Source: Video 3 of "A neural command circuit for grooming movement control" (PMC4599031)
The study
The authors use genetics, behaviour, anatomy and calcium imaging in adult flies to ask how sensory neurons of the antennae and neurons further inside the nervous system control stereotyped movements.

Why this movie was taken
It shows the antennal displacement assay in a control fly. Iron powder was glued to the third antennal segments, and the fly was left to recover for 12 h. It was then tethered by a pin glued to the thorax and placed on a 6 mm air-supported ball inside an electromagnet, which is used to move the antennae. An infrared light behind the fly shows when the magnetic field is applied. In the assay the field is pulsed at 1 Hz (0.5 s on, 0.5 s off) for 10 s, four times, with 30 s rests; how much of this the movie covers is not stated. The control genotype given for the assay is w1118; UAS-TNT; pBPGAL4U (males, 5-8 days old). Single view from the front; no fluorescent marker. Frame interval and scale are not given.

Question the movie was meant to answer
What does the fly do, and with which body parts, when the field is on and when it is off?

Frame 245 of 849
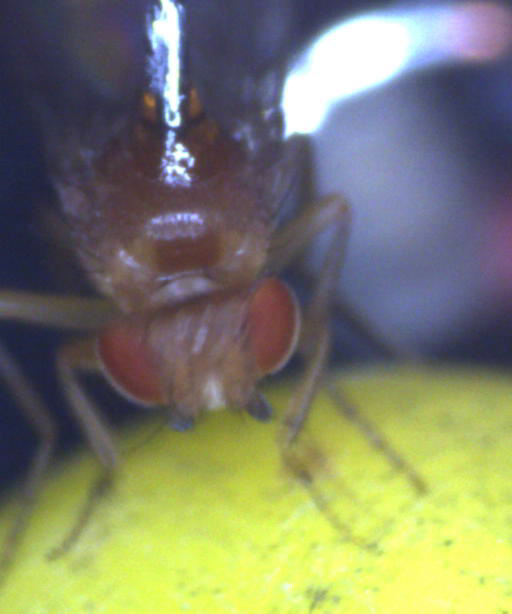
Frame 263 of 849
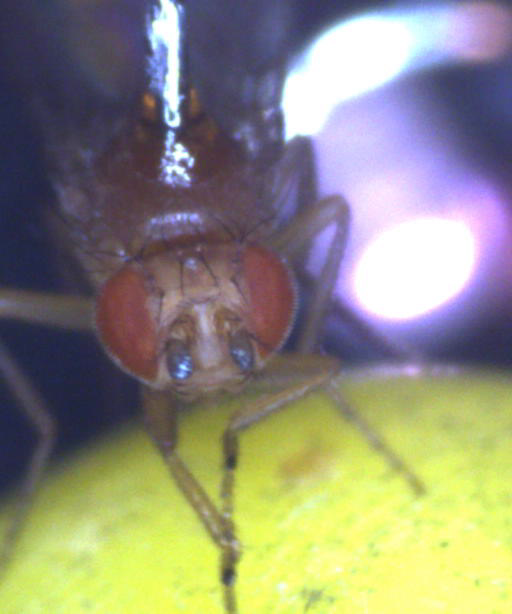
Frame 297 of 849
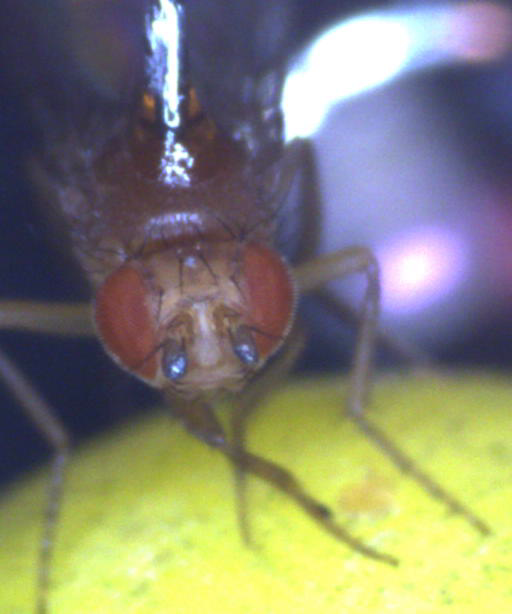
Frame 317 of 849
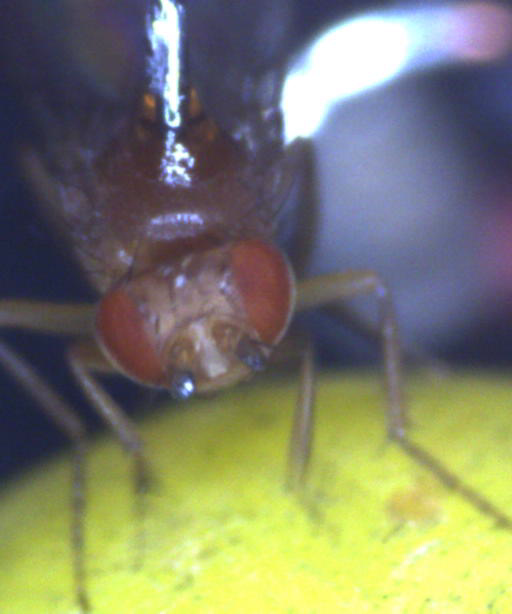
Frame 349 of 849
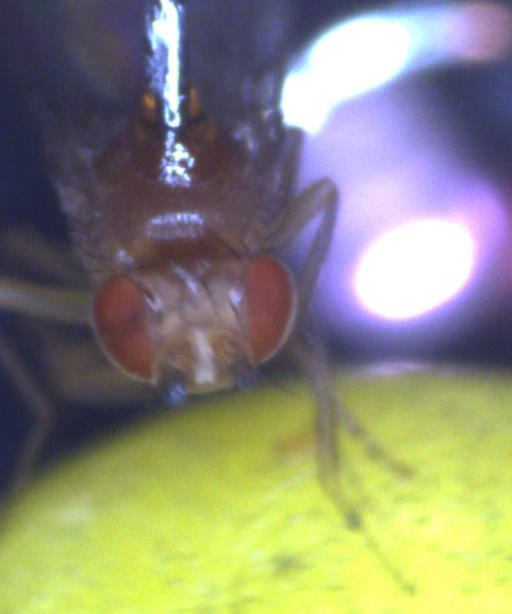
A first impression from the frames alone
Leg rubbing gates the response to antennal deflection: the same pull no longer evokes prompt sweeping. Seen: pulses one and seven reach a fly that is not grooming, and its right foreleg lifts within about five frames. In pulses five, six and ten the third segments also swing inward, but the fly holds its rubbing pose or keeps rubbing with the head level; only at the end of pulse six does a brief sweep-like movement appear. Established: grooming circuits use suppression hierarchies in which head cleaning generally takes priority. Inference: rubbing may block antennal input from reaching the sweep program until a cycle finishes, either centrally or through adaptation of Johnston's organ. The stronger answer in pulse seven argues against simple adaptation.

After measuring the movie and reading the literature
A leg-rubbing fly often ignores antenna tugs
In one tethered fly, magnetic tugs on the antennae were followed at once by cleaning in two of two cases when the fly was standing but in one of five when it was rubbing its front legs, which is too few to prove a block and fits an already published competition between these movements.

What could not be shown comes first. To say that leg rubbing blocks the response to an antennal tug, one needs tugs delivered at random into standing and rubbing in several flies. This movie has one fly and seven usable tugs, and the counts do not reach significance: prompt cleaning in two of two tugs from standing against one of five from rubbing (p = 0.14). Nor are sweep starts clearly tied to tugs over the whole train (three of nine, p = 0.14).

What is seen. The lamp marks eleven tugs. In the first and seventh the fly was standing or stepping, and a foreleg left the ball within four frames, about 115 ms if the train is exactly 1 Hz. In the fifth, sixth, tenth and eleventh it was rubbing its forelegs. The antennae swung but the head stayed level; the fifth and tenth gave no sweep, the sixth gave one at its end after rubbing had stopped, and the eleventh, which the first reader left out, gave one after about 0.7 s. The description is therefore right.

What speaks against a gate. In the third tug the legs had just come together below a level head, yet the fly swept within four frames. Earlier, a rubbing bout turned into a sweep with the field off, just before the second tug. I had suggested that resistance grows as a bout ages; the five bouts show no such trend, and I withdraw it.

What is unlikely. The left antenna moved at least as far in most unanswered tugs as in answered ones; the right could not be tracked. The still, legs-together pose is not the magnet pulling on iron-dusted legs, since it starts before the fifth tug and recurs without field. In Video 6, three light pulses to the antennal sensory neurons fall within a rubbing bout without a sweep, which hints at a site beyond the joint but is one bout in one fly.

What it means. The paper did not score leg rubbing and says only that it often accompanied evoked movements; its ethograms show head and antennae alone. The idea is published: Seeds and colleagues placed rubbing in a suppression hierarchy and showed that forced rubbing impairs cleaning, and Ravbar and colleagues showed rhythmic alternation of sweeping and rubbing under constant drive. The bouts here have about that length. This is a small, ordinary example of that competition; where in the nervous system it arises is untested.

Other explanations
1. Sweep/rub alternation on an internal rhythm, with tugs adding little once the train is running (about 50%; overlaps with the best explanation, so these do not sum to 100). For: published 0.3-0.6 Hz alternation, persisting under constant drive; field-off sweep starts at about 155 and 393; pulse locking not above chance (p=0.14). Against: +4 frame starts from standing in P1, after a still period, and P7.
2. Chance (about 30%): one fly, seven informative pulses, p=0.14.
3. Johnston's organ adaptation or habituation (about 10%). Against: P7 and P1 both +4 frames; Video 6 bypasses the joint, though channel or synaptic adaptation is possible there.
4. Smaller deflection in silent pulses (<5%): measured equal or larger on the left antenna; right antenna not measured reliably.
5. Field holding iron-contaminated legs together (<5%). For: the still pose covers much of P5 and P10. Against: it is present at 259-261, before P5, and recurs without field at 561-575 and 623-631.

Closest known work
PMC4136539 (Seeds 2014, opened in part) is nearest: leg rubbing is placed in the suppression hierarchy; in the model it suppresses body cleaning until the legs are clean; constitutively activated rubbing left dusted flies less clean, though not for eyes. Same: rubbing competes with head-directed cleaning. Differs: dust and forced rubbing over minutes, not single antennal tugs during natural rubbing. Left as new: only the pulse-by-pulse description in one fly.
PMC8694699 (opened in part): sweep and rub bouts alternate at 0.3-0.6 Hz, also under constant optogenetic drive. Same: rubbing goes on despite sensory drive. Differs: bristle drive and dust, no pulse test.
PMC5614557 (opened in part): new sensory activation interrupts ongoing posterior grooming. Differs: not leg rubbing.
PMC7652415 (opened by keyword): JO subgroups eliciting antennal grooming; no rubbing gate in passages returned.
PMC6594582 (not opened; abstract only).

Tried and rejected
Bout-age dependence: tested and withdrawn (rank correlation 0.05, n=5). P9 as a second counterexample: dropped, since on re-viewing 407-409 the legs look lowered rather than clearly rubbing. Pulse locking of sweeps: 3 of 9, p=0.14, not significant. Onset state: p=0.14, not significant. Smaller deflection: rejected for the left antenna. Magnet holding the legs: rejected. Lamp or repeated-frame artefact: none found. Automatic head-template scoring was confused by head roll, so sweep starts were read from frames by one unblinded observer.

